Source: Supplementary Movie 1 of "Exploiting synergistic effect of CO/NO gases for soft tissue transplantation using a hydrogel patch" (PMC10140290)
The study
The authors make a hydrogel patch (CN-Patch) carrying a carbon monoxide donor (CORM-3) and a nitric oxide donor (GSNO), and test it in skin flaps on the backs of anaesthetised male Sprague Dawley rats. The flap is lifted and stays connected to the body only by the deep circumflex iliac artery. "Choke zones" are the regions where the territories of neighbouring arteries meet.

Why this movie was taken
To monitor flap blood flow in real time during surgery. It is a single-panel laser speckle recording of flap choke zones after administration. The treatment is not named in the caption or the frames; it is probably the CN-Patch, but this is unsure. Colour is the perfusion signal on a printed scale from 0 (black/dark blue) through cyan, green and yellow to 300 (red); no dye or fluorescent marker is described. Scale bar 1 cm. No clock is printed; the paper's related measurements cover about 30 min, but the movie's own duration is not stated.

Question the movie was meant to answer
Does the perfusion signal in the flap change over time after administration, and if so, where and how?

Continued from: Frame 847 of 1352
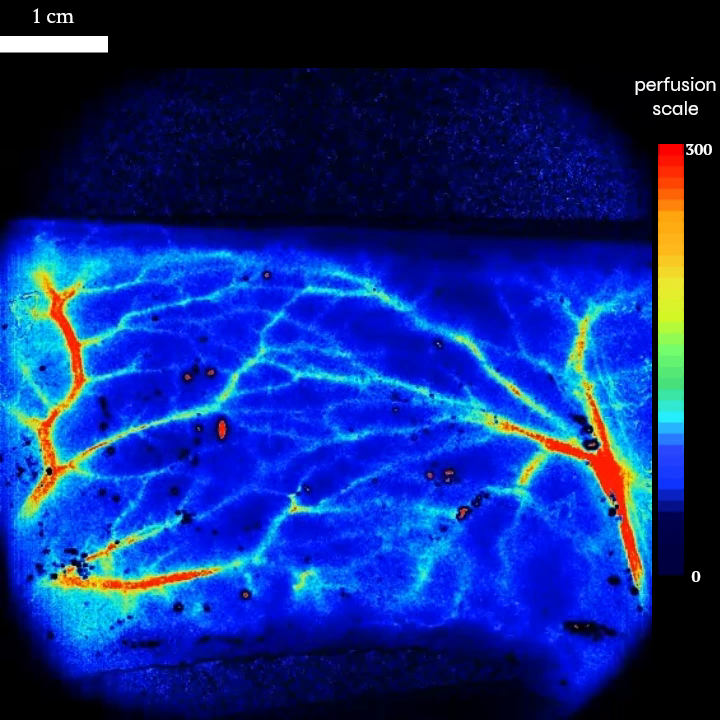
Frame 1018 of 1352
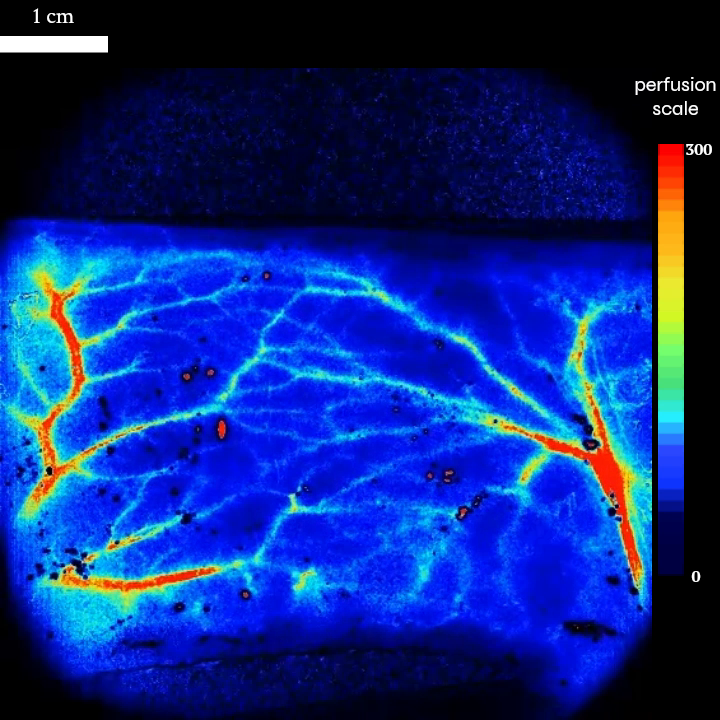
The flap is wavering around a somewhat reduced flow rather than steadily losing it. The middle far-side vessel and its angled link strengthen gradually, with the lower vessel's fork, then slip back, leaving the middle vessel near where it began. The net loss is small: the fork ends dimmer, the short side branch weakens slightly, and tissue in the lower flap between the branches darkens a little. Bloodless background stays flat, so the rise and fall probably reflect real flow, although the swing is modest.

Vessels in separate parts of the choke region rise and fall together, which fits a shared influence such as arterial pressure, anaesthetic depth or slow changes in smooth-muscle tone. This reversibility weakens my suggestion that waning NO or CO signalling drove the last decline, since fading donors would not readily explain the temporary recovery. The pedicle and edge trunk stay saturated, and the choke links remain slender but perfused, so the territories are still connected.

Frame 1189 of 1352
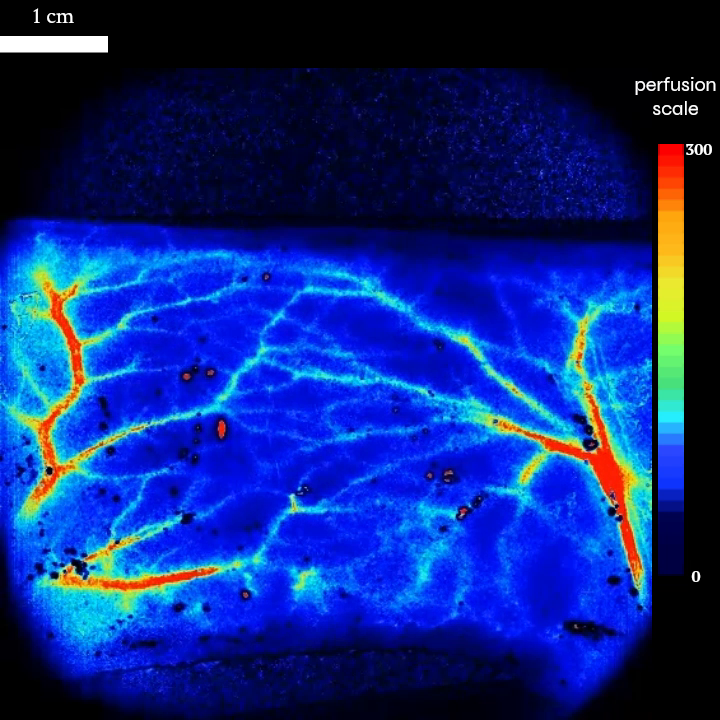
The flap goes through another dip and recovery, this time strongest in the branches near the pedicle, and ends at about its earlier raised level. The short side branch, the branch running up from the pedicle and the outer part of the thick first branch fade to a low around frames 1057-1078, then climb back, and the side and upward branches finish above where they began. The middle and lower far-side vessels weaken slightly a little later, around frames 1084-1100, and also recover. The links and the lower vessel's fork drift down slightly and barely share in the recovery.

The swing seen in the last interval has therefore recurred, although two or three dips cannot show a regular rhythm of vessel tone. Because inflow branches lead and far-side vessels follow, a temporary fall in arterial pressure or in the pedicle artery's calibre would fit, with anaesthetic depth a possible cause. Donor-driven relaxation alone would not readily explain a reversible dip, though it could still set the raised level around which flow varies. Bloodless background stays flat. The choke links remain slender, perfused and on the same routes, with no new connection.

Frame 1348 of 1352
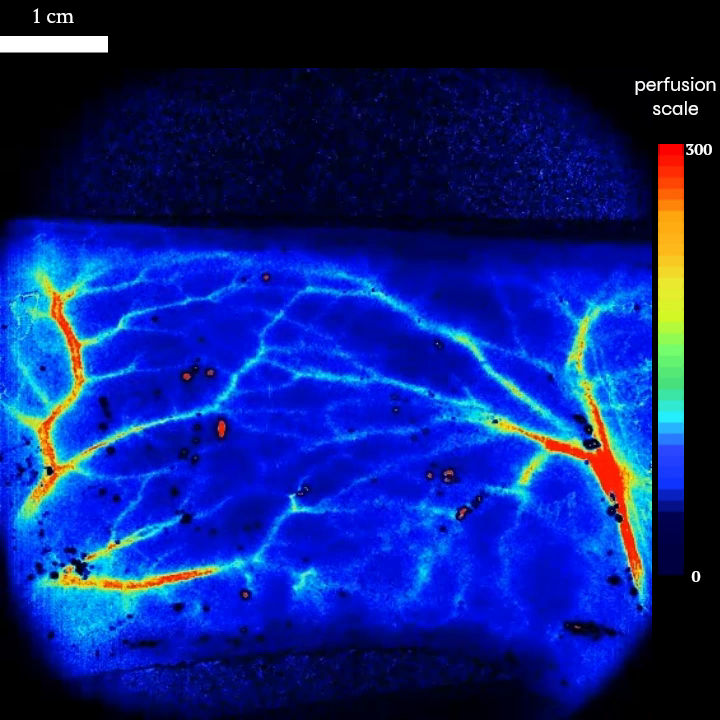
The flap is losing more flow, across most of its network, as the recording nears its end. The early part wavers, and most of the fall comes after about frame 1270. The thick first branch's high-flow core shortens back toward the pedicle, the branch running up from the pedicle loses about a fifth of its signal, the lower far-side vessel's core slips below the top of the scale, and the middle vessel falls toward mid-scale. The edge trunk also eases out of full saturation, and tissue around it and across mid-flap darkens, while the bloodless background stays flat.

This fall is more widespread than the last dip and has not reversed before the recording stops, so it could be another passing swing or a lasting decline. Inflow and far-side vessels weaken together, so less blood is probably entering and crossing the flap. Falling arterial pressure or returning smooth-muscle tone could do this, and waning NO or CO signalling is possible again, though unproven.

The choke links dim slightly but stay perfused on their original routes. Far-side flow still exceeds its early low, so the response is a slow, uneven rise, a wavering raised state and a partial decline, without an obvious new connection.

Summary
The flap lives on what is probably a single inflow, the deep circumflex iliac pedicle. Moving red cells generate the speckle signal, which falls across the slender mid-flap links (probable choke vessels) and rises again in wider far-side vessels. No clock is printed, so times are frame numbers; each perfusion image is held for several frames, giving about 187 separate images. Frames 1–25 change little apart from a rise in the lower far-side vessel. Around frames 31–55 a mid-flap band appears and fades; it also brightens bloodless background, so it is largely an artefact. A glare mark left at its edge stays to the end, so this was probably handling or the administration itself.

From about frame 85, flow builds along existing vessel paths in a staggered order. The far-side edge trunk gains half its rise by about frame 130, the outer first branch by about 270, and the short side and upward pedicle branches later still. The raised state is fullest around 500–680. It dips and partly recovers near 805 and again near 1060–1100, then falls after about 1270. Lower resistance through relaxing smooth muscle would fit. Higher arterial pressure could contribute, but alone should lift all branches together. NO and CO can relax such vessels, but their role here is inferred.

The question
The movie answers this partly. The perfusion signal does change: frames 61, 175 and 676 show a slow rise in the far-side edge trunk, lower vessel, pedicle branches and tissue between them, and frame 1348 shows a partial, uneven decline. The edge trunk, lower vessel, pedicle branches and the part of the middle vessel nearest the trunk all end above frame 1. The central link brightens by roughly 70% at its peak, but stays below mid-scale on an unchanged route. More flow through the links is therefore supported, while wider choke vessels are not shown directly. Pedicle saturation, the early artefact, an unnamed treatment and no control or blood-pressure record leave the cause, and the true timing, unresolved.

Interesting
1. The far-side edge trunk rises strongly and early, but the middle vessel joining it keeps its gain only near the trunk; at its link end it rises, then returns to its starting level (frames 1, 676, 1348). The trunk may be fed by other links, or some of these vessels may be veins: in a similar rat flap, choke veins were wider than choke arteries and dilated after surgery while the arteries constricted (PMC7061670). The mismatch is fairly sure, its cause unsure. Direction-sensitive Doppler imaging, or briefly clamping individual links, would test this.

2. The lower vessel's fork brightens by frame 175, stays high at 676, then gives back about two-thirds or more of its gain by 1348, while the vessel beyond it stays raised. This could be local return of tone, or rerouting through parallel twigs. I am moderately sure of the change. Diameter measurements with simultaneous arterial pressure would test it, as would a local guanylate cyclase inhibitor.

3. A rounded area of the lower flap near the pedicle stays dim while surrounding tissue brightens (frame 676). It may have sparse or constricted small vessels and be prone to ischaemia, or simply differ in thickness. Confidence is low. Indocyanine green angiography, tissue-oxygen measurement and later histology would distinguish these.

4. Vessels in separate parts of the flap dip and recover together near frame 805, and in sequence, pedicle branches first, near 1060–1100. The dips are fairly sure, their cause unknown: arterial pressure, anaesthetic depth or slow changes in vessel tone. Recording arterial pressure alongside perfusion would decide.

